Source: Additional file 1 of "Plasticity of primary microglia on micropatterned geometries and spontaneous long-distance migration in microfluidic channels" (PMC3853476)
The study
The authors grow microglia, the resident macrophages of the brain and spinal cord, on silicone (PDMS) surfaces with pillars or line gratings and in microfluidic devices, and examine their shape and motility.

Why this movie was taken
To record the baseline behaviour of primary cortical microglia from newborn rodents (the paper uses rat and mouse; which one was filmed here is not stated) in a fibronectin-coated PDMS device. No chemical gradient or drug is applied. It is a single bright-field view, 4× objective, with no fluorescent marker. Parallel microchannels (12 µm wide, 500 µm long, 10 µm high) run across the middle of the image and join a culturing chamber on each side. Recording began about 30 min after plating, with one image every 30 min for 20 h. No clock or scale bar is visible in the frames supplied; the channel length gives the scale. The file has more frames than the stated interval would give, so frame number is not a direct measure of time.

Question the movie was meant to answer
How do the cell bodies and processes of primary microglia behave over time in the chambers and microchannels when no stimulus is applied?

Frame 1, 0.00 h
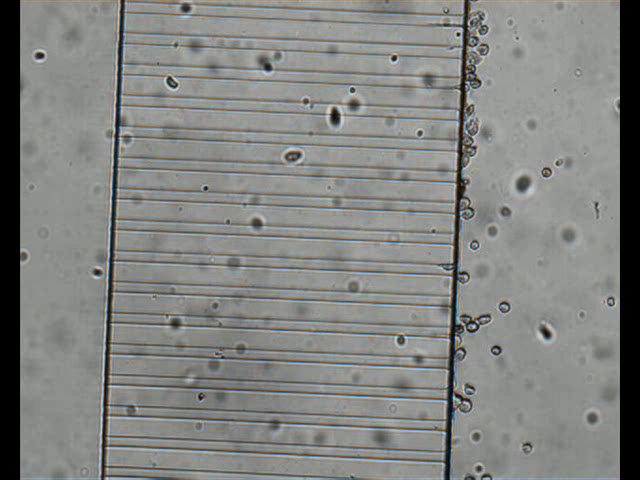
Primary cortical microglia, the brain's resident macrophages, have been plated about 30 minutes ago and are only beginning to attach. Nearly all the identifiable cells are in one chamber, most of them rounded, refractile bodies roughly 12-15 µm across, judged against the 500 µm channels. Many are packed along the wall where the channels open, probably carried there by flow during loading rather than by migration, since they have had little time to crawl.

In other work, microglia bind fibronectin through integrins, then spread by actin polymerisation at the leading edge. They extend and retract processes to sample their surroundings, and myosin contraction helps bring the cell body along. Here no gradient is applied, so the movie asks how much of this they do spontaneously, and whether the open chamber floor and the 12 × 10 µm channels, about as wide as a rounded cell, shape it differently.

A few cells are already less round: some beside the wall are elongated, and one lies just inside a channel mouth, tapering to a point down the channel. That could be early polarisation or passive wedging; later frames must decide. The channel interiors otherwise hold no clearly recognisable migrating cells, as the blurred spots lie outside the focal plane.

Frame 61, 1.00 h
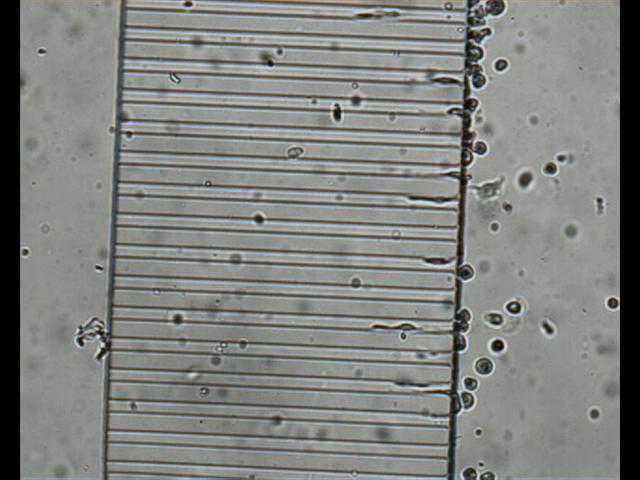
Microglia are now crawling into the channels, without any imposed gradient. At least six have entered, most stretched into spindles 40-70 µm long, lying along a channel and often against one sidewall. The deepest, in the topmost channel, already has its front about 165 µm in. The cell noted at a channel mouth is now fully inside and has crept about 20 µm in two similar steps, favouring early polarisation over passive wedging.

One cell in the lower half shows a likely mechanism: it first had a thin process ahead of a rounded body; later both tip and body lay about 30-35 µm deeper, and the body had flattened. Actin polymerisation probably drives the front while myosin contraction draws the body along. Differing advances, with many neighbours still at the wall, argue against simple flow. Inward direction mainly reflects where the cells were loaded.

On the open floor, confinement is absent: one probable microglia spread into a broad, thin sheet, then became compact with several projections. Most others remain rounded. The branched clump newly present at the opposite wall could be cells or debris.

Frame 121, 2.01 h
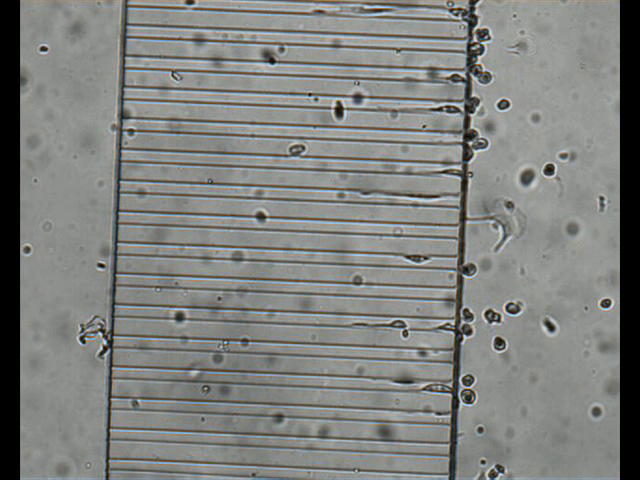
Inside the channels, microglia are uncoupling protrusion from body movement. One mid-row cell first draws its rear away from the mouth, then stretches both ways to about 120 µm, its body flattening and slipping back while its tip lies roughly 150 µm in. Another barely elongates, yet its compact spindle advances about 30 µm. In the topmost channel a cell sends its front about 220 µm deep, well ahead of its body. Both ends probably compete: actin polymerisation extends the processes, while adhesion and myosin contraction decide which way the body is pulled.

A formerly rounded cell at a mouth now has its body inside, behind a long fine process. Its neighbour one channel up has shortened back toward the mouth, so entry is reversible, as expected of exploration without a gradient and hard to explain by one-way flow. More cells are entering, some behind earlier ones.

The open-floor cell spreads again into a thin sheet, then a broad fan with a curved arm and a slender process reaching the wall, so its spreading is cyclic rather than progressive. A second, thin microglia has unfolded on the floor into a small fan with two fine processes, probably from a nearby round cell no longer in its place. Many others remain rounded.

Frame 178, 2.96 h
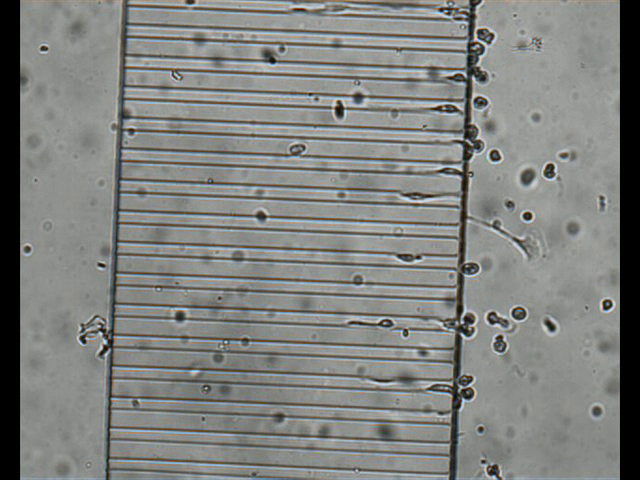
Microglia are splitting between cells that stretch and gather in place and cells that keep advancing. The mid-row cell that had stretched to about 120 µm withdraws its leading tip by about 55 µm and re-forms a compact body, keeping a tail toward the mouth. Its deepest reach was therefore a probe rather than committed migration. A lower cell does the opposite: its tip stays nearly fixed while the body rounds and moves about 20 µm toward it, as expected if the front adhesion holds while myosin pulls. Another cell pushes out a new long process, and a fine one newly enters a channel from cells at the wall.

Others carry their bodies deeper: the compact spindle gains about 10 µm without changing shape, a thin cell in the lowest occupied channel about 30 µm, and the topmost cell's front reaches about 260 µm.

On the open floor, the spread cell turns from a multi-armed fan into a polarised form, its broad sheet facing away from the wall and a roughly 90 µm process still reaching back to it. Probably actin drives the sheet while the rear adhesion has yet to release.

These changes appear as one step, so their order is unresolved.

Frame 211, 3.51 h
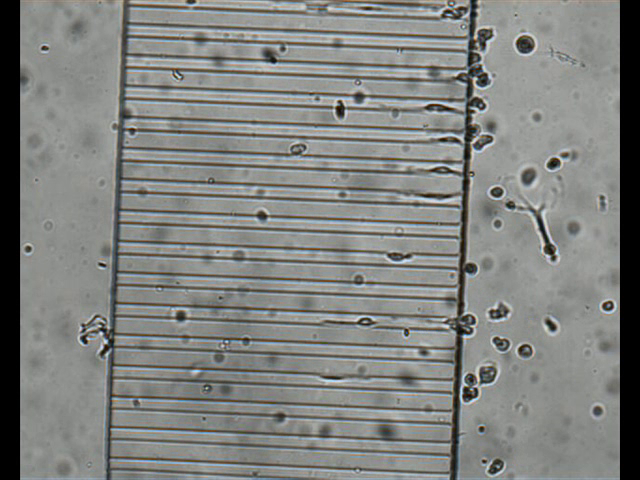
Microglia are now mixing sustained travel with reversal. In the lower channels, the cell that had drawn its body forward carries tip and body about 30 µm deeper together, suggesting that front adhesion, contraction and rear release are better coupled. A thinner cell in the next occupied channel below advances about 70 µm, mostly late in the interval. The topmost cell instead gathers up and settles about 220 µm in.

Elsewhere cells turn back. The mid-row cell withdraws nearly to the mouth, then stretches inward again to about 90 µm. A follower behind the advancing lower cell enters, then returns to the mouth, and another cell leaves its channel entirely, while a new body enters higher up. Opposite directions at once fit self-generated polarity better than flow or a shared cue.

The open-floor cell has lost its long contact with the wall. Its broad sheet gives way to a narrow shaft, and a thin fan and forked processes form at the opposite end, so its polarity has probably reversed. A second, thinner floor cell crawls about 40-45 µm away from the wall as a slender spindle.

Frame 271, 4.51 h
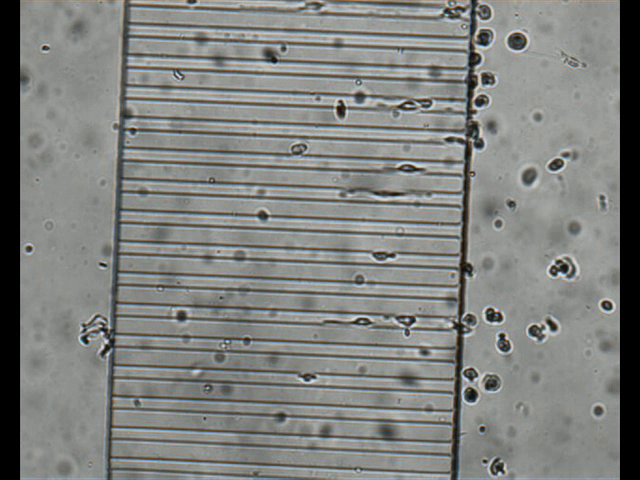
Net travel into the channels now dominates, as most microglia there carry their bodies deeper. Two upper cells advance about 45-50 µm, and one of them newly has a second body close behind it, about 30 µm away; division or fast entry from the wall could each explain this. The compact spindle gains a further 25 µm. The mid-row cell that had retreated first gathers into a spindle, then stretches to about 125 µm with its tip roughly 170 µm in and its rear clear of the mouth. This resembles an inchworm cycle, probably myosin contraction with rear release, then renewed actin-driven extension. In the lower half, the follower re-enters and moves about 65 µm toward a leader that barely advances, so an occupied channel does not exclude entry.

On the open floor, the spread cell withdraws its forked processes and fans out at the opposite end, so the reversal noted earlier was short-lived. A round cell near the fork vanishes from its place as round bodies appear on the retracting end; the microglia then compacts into a lobed cluster farther from the wall. It probably pulled that cell in, but bright-field cannot distinguish engulfment from adhesion.

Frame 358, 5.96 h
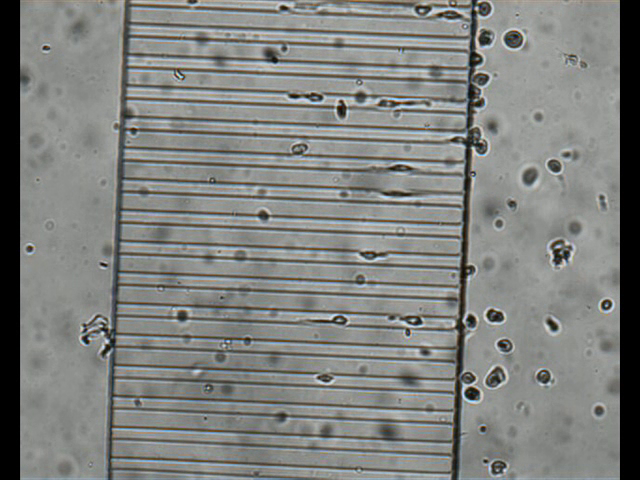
Microglia in neighbouring channels have diverged, as expected if each cell sets its own polarity. In an upper channel, two cells that had been nearly touching separate: the leader carries its body about 135 µm deeper in two stages, while the follower advances about 55 µm and trails a long process toward the mouth. This follower's rear probably releases more slowly than its front pulls. In the topmost channel, two cells that had lain overlapping just inside the mouth draw apart, one moving about 35 µm deeper.

In the lower two-cell channel, the leader gains about 35 µm while its follower backs up about 35-40 µm and then partly returns, so following is not coordinated. The cell below retreats about 25 µm. The mid-row cell pulls in its long front and slips back about 10 µm, yet stays roughly 15-20 µm deeper than before its last stretch, so that inchworm step was partial rather than cancelled.

On the open floor, the lobed cluster shifts about 20 µm without fanning out again. A round cell moves about 65 µm, but drift could also explain this.

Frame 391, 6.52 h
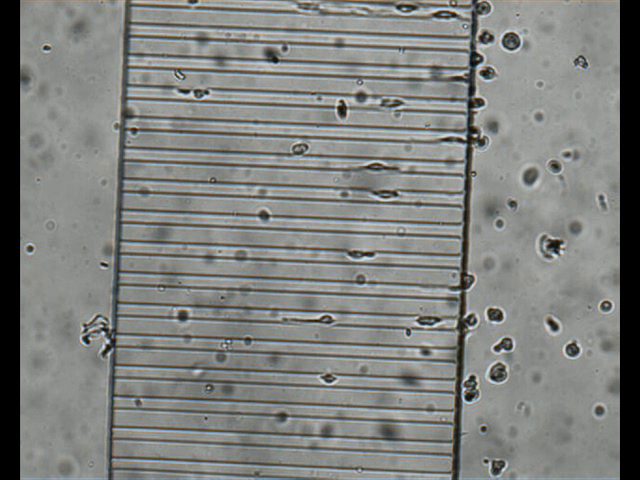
Front and rear movements are completing separately within the channels. In the upper channel, the leader travels about 165 µm in two similar steps while staying compact, so protrusion, traction and rear release are probably well coupled. Its follower holds its body in place and draws in the trailing process, first as a swelling near the old tail tip. This supports the earlier guess of slow rear release, but retraction brings no forward gain.

In the lower two-cell channel, the leader gains about 20 µm. Its follower first stretches deeper, its rear nearly fixed, then gathers up and moves its body about 40 µm back toward the mouth. The inward front probably lost its grip or its drive, and the former rear became the working end. Two other microglia at the wall push thin processes into channels, leaving their bodies outside.

On the open floor, the lobed cluster extends arms on opposite sides, then forms one curved sheet facing the wall, with rounded lobes behind. Actin protrusion has probably consolidated on one side, restarting its spreading cycle.

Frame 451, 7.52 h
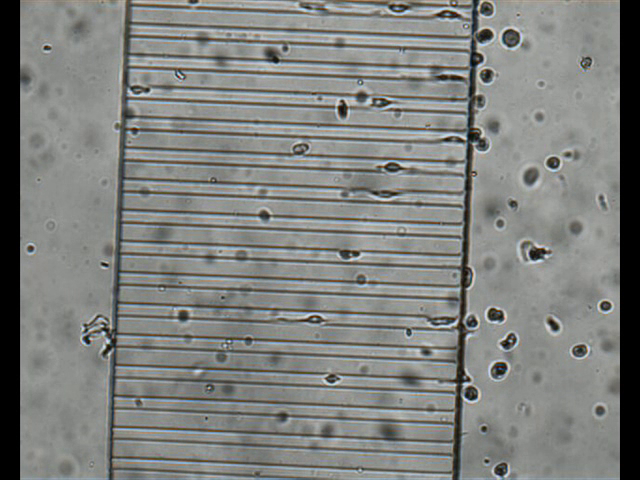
Sustained travel has carried one microglia nearly the full length of its channel: the upper leader gains about 60 µm and then about 25 µm, ending just short of the opposite chamber. Its front-to-rear coupling has therefore persisted, while its follower gains only about 15 µm. The compact spindle persists differently, creeping about 15 µm to some 170 µm in; its advance of roughly 20 µm per hour since entry has shown hardly any stretching or reversal.

Elsewhere, probing does not commit a cell to entry. One cell at the wall withdraws its long process and flattens against the wall, whereas another draws its body into a channel behind its process. A lower cell newly squeezes into a mouth. Actin probably extends all these probes, with adhesion and myosin traction deciding which ones pull the body in. The follower in the lower two-cell channel backs up about 25 µm, rounding, then stretches a thin process inward again, so the reversal did not fix its polarity.

On the open floor, the curved sheet persists as the clustered body shifts about 25 µm toward the wall and leaves a short tail. This supports the sheet being its working front, now pulling the body instead of only spreading.

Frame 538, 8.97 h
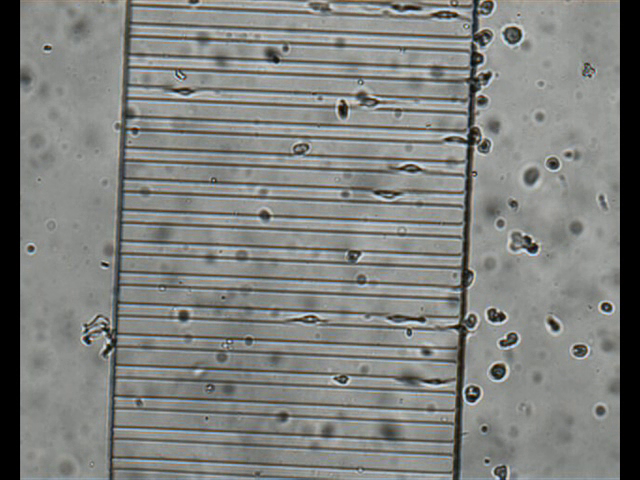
Microglia can reverse or stop even after long, directed travel. The upper leader stops just short of the opposite chamber, moves its body about 55 µm back in one step, then stretches into a spindle about 10 µm farther back. Its persistence was therefore not commitment to crossing. Its former rear has probably become the actin-driven front, though the trigger cannot be seen. The steady compact spindle also ends its run: it rounds up and slips back about 10-15 µm, so its polarity has probably collapsed.

The leader's follower extends a process toward the mouth, then withdraws it as its body moves about 15-20 µm deeper, so this probe did not set direction. Another mid-row cell flattens and stretches, then regathers about 25 µm nearer the mouth, as expected of protrusion followed by contraction. A third cell leaves its channel and rejoins neighbours at the wall.

Meanwhile, the follower in the lower two-cell channel re-advances about 50 µm while its leader barely moves, and the cell squeezing into a lower mouth is now fully inside.

On the open floor, the sheet broadens, then shrinks into lobes as the cluster shifts about 20 µm toward the wall, another partial spread-and-contract cycle.

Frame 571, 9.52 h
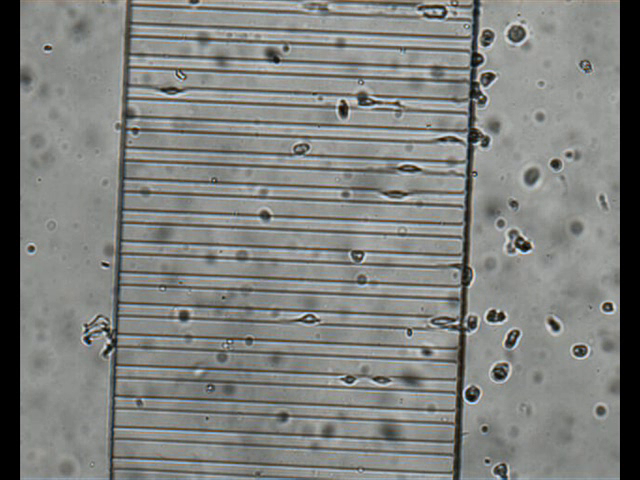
Neighbouring microglia keep choosing opposite directions, and some reverse again. The upper leader swings back about 15-20 µm toward the far chamber, so its retreat was not a lasting change of polarity. Its follower extends a 50 µm process toward the mouth while its body stays put. In the lower two-cell channel, the follower undoes its re-advance, backing about 55 µm toward the mouth in two steps. There it comes alongside a third microglia, which squeezes in from the wall along the opposite sidewall, behind a thin front.

The recent entrant below advances about 75 µm. It first sends a thin front ahead, and its body later occupies roughly the place the tip had reached, as expected if the tip adheres and myosin then draws the body up. It stops about 50 µm short of the resident cell, which barely moves.

In the topmost channel, two cells draw together and then appear as one larger refractile body. Overlap is likelier than fusion, but bright-field cannot decide. A wall cell newly probes a channel. The open-floor cell broadens its sheet, then retracts it into lobes, repeating its cycle.

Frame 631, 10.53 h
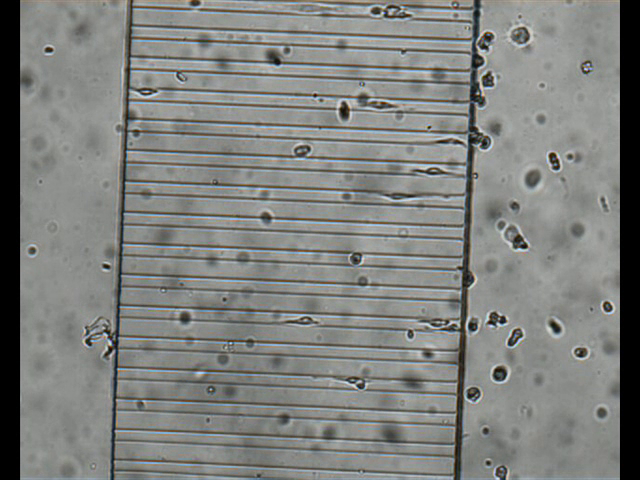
Contact between microglia in a channel neither repels nor merges them here. In the lowest occupied channel, the recent entrant closes its 50 µm gap in one step and overlaps the resident, and both bodies then stay near the same place. In the lower two-cell channel, the third microglia now lies fully inside, its dark body against one sidewall and the follower against the other. In the topmost channel, the large refractile body moves about 55 µm deeper and resolves into separate outlines, strengthening overlap over fusion.

The upper leader advances about 35-40 µm in two steps, its thin tip now reaching the far mouth. Its follower's body shifts about 20 µm along the process it had extended toward its own mouth, so this probe did set direction, probably through tip adhesion and myosin traction. One mid-row cell moves about 35 µm back toward its mouth, while its neighbour barely moves its body but stretches processes both ways. A wall cell pushes a rounded lobe into a channel, then withdraws it.

On the open floor, the clustered cell gathers into lobes, then spreads a sheet away from them. Another floor cell near the wall newly sprouts short projections; at about 25 µm across it is nearly twice as wide as the rounded microglia, so its identity is less certain.

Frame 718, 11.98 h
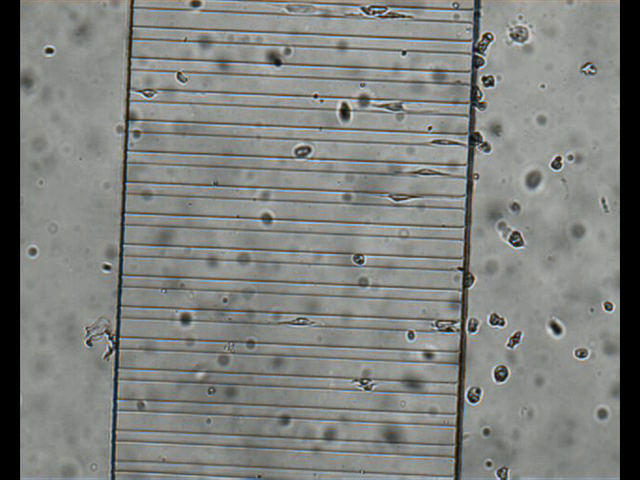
Most microglia are now remodelling in place, with short body shifts replacing long journeys. The upper leader's body stays near the far chamber although its tip had reached the mouth, so this contact has not pulled it out. Its follower shifts about 20 µm toward its own mouth as the end facing it changes from a taper to a broad, forked edge. This is probably an actin-driven front, with the deeper taper now its tail.

In the lowest occupied channel, the overlapping pair backs up about 15-20 µm, withdraws its long inward process and regathers with short projections. Contact therefore does not immobilise the cells, though which one pulls is unclear. In the topmost channel, one refractile cell moves about 25 µm deeper while its partner flattens and stretches, further supporting separate cells.

On the open floor, the clustered cell forms a ragged sheet, then contracts into an angular body with a pale lobe left at its edge, probably through myosin. The sprouting cell near the wall grows more ragged; spreading or blebbing could explain this.

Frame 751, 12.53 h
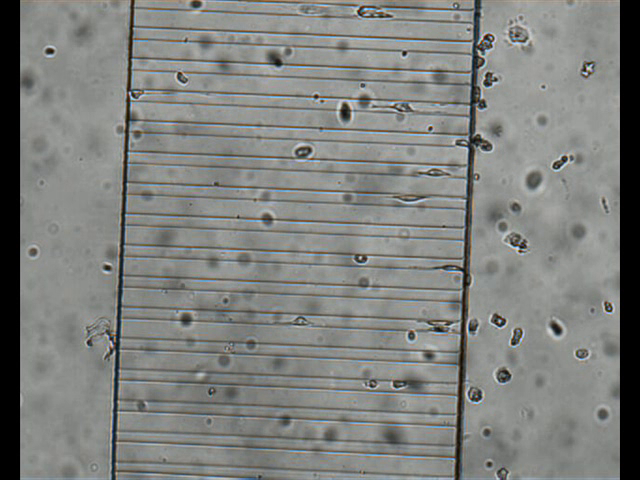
Microglia that overlap in a channel can separate again, so their contact is reversible. The pair in the lowest occupied channel first forms one longer outline, then resolves into two bodies about 40 µm apart, which supports separate cells rather than fusion or engulfment. Outward traction has probably overcome any adhesion between them. Pairs in the topmost and lower two-cell channels stay overlapped, so parting is not the rule.

Protrusion also commits a cell to entry: a microglia at the wall first sends in a thin process, then its body follows just inside the mouth, as expected if the tip adheres and myosin draws the cell up. A remnant at the wall could be its rear or a neighbour.

The upper leader's body moves about 15-20 µm to the far mouth, trailing a long thin process, so its earlier halt was only a pause. Its follower and three mid-row cells shift about 12-25 µm the other way, still favouring self-set polarity.

On the open floor, the clustered cell spreads, then becomes ragged.

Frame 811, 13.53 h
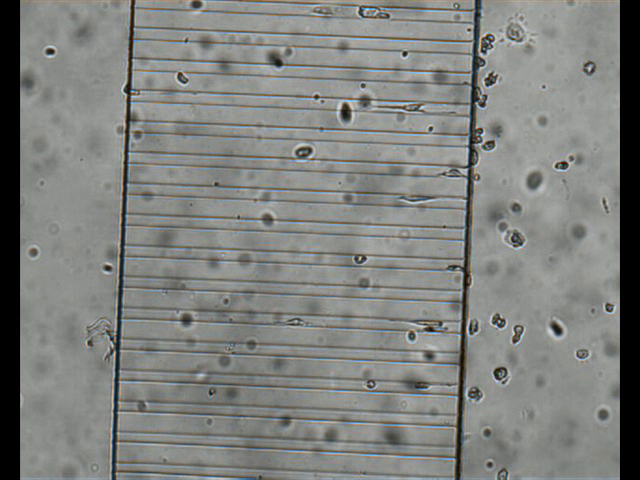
Long-range channel travel now ends in emergence. The upper leader straddles the far mouth, its body partly in the opposite chamber and its long trailing process no longer visible. Front traction and rear retraction have probably been recoupled, completing nearly the whole crossing without a gradient.

Other microglia head back toward the loading side: a mid-row cell moves about 25 µm in two steps until its front meets its mouth, and the upper leader's follower shifts about 15 µm with processes stretched both ways. In the lowest occupied channel, the separated pair widens from about 40 to 70 µm apart as the outer cell flattens behind a process toward its mouth, so separation continues as active migration. Conversely, a follower in the lower two-cell channel extends deeper.

A microglia that had occupied one upper channel for hours leaves it. A thin remnant stays briefly in the mouth while an elongated body appears on the wall just below, then hooks a process into the next channel, where the mid-row cell lies. One cell has probably left one channel and begun probing another. The recent wall entrant lower down stays hooked just inside its mouth.

On the open floor, the clustered cell and a four-lobed cell become compact, probably through myosin contraction, while the ragged cell near the wall keeps fine projections around its body.

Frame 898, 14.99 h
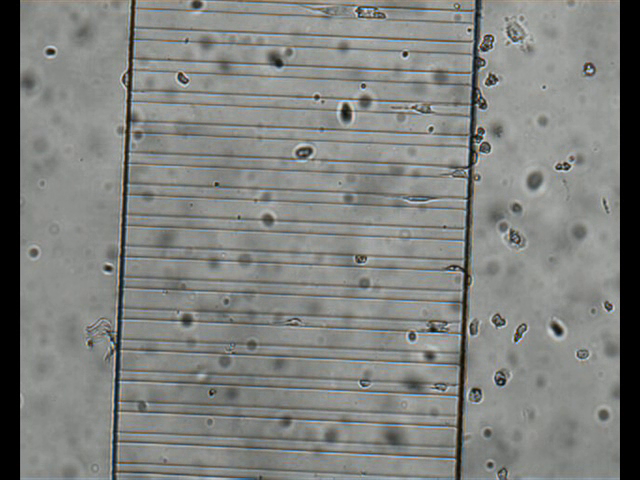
The upper leader has completed its crossing: early in the interval it clears the far mouth, then settles as a flattened body against the opposite chamber's wall, about 15 µm from its exit, and stays there. Renewed adhesion to the wall probably holds it, so leaving confinement does not by itself prolong travel.

Behind it, its follower withdraws the process facing its own mouth, yet its body gathers about 15 µm that way, as expected if the tip gripped while myosin contracted. In the lower two-cell channel, the follower pulls in its long inward process and compacts nearer the mouth, so that extension was only a probe. The separated pair in the lowest occupied channel widens from about 75 to 110 µm, mostly because the outer cell keeps moving outward.

On the open floor, the clustered cell re-forms a thin sheet, and the ragged cell near the wall broadens into an angular veil, favouring spreading over blebbing. Another cell fans out, then regathers. A third body becomes two-lobed; a neighbour joining or division could explain this.

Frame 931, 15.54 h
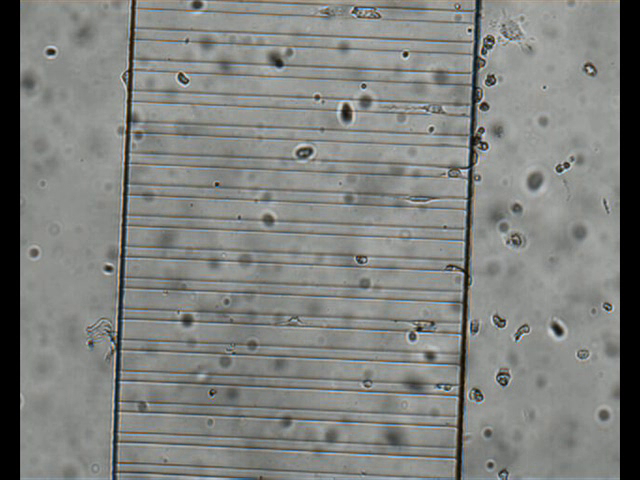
Microglia in the channels are still turning over their polarity, with short body shifts and no new crossings. The upper leader stays flattened against the opposite chamber's wall. Its follower moves about 20 µm toward its own mouth while its rear process lengthens to roughly 70 µm, so its front probably pulls faster than its rear adhesions release. In the topmost channel the imbalance resolves the other way: the flattened cell quickly draws in about 25 µm of its long inward tail, but its body advances little.

In the lower two-cell channel, the follower moves about 20 µm deeper again behind a renewed thin process, so its compaction near the mouth was only a pause. A mid-row cell rounds up and draws slightly back from its mouth.

On the open floor, the clustered cell pulls in much of its sheet, probably through myosin, while the ragged cell near the wall flattens further and grows longer spikes, supporting spreading over blebbing. At the wall, one cell points outward, then becomes compact again.

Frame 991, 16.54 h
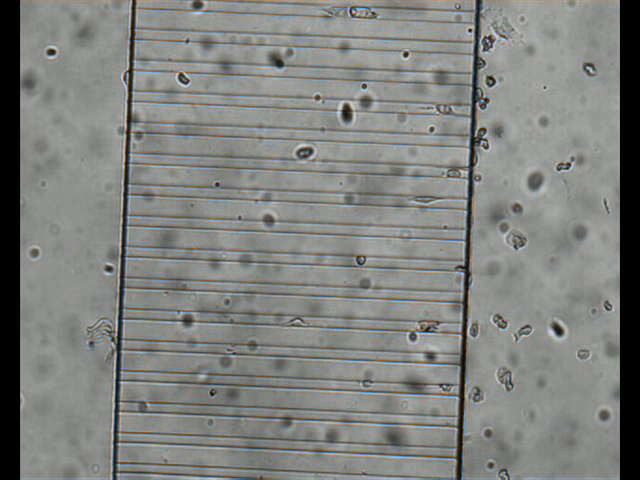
Rear release is now catching up in the upper leader's follower. In two steps, it pulls its inward tail in from roughly 70 to 25 µm, while its body shifts about 12 µm toward its own mouth. Its rear adhesions probably yielded to myosin tension, so the lag seen earlier was temporary and most of the shortening was not turned into travel.

A mid-row cell already hooked around its mouth draws most of its visible body out of the channel in the first half of the interval, leaving only a short remnant inside. In the lower two-cell channel, the follower loses its long inward process late and compacts slightly nearer its mouth, so that renewed extension was again a probe. Its leader barely moves.

The upper leader stays outside its exit and flattens further along the wall, consistent with stronger spreading there. On the open floor, the ragged cell becomes a thinner, broader veil reaching toward the wall, the clustered cell pushes out a sheet again, and the two-lobed cell elongates, leaving its origin unresolved.

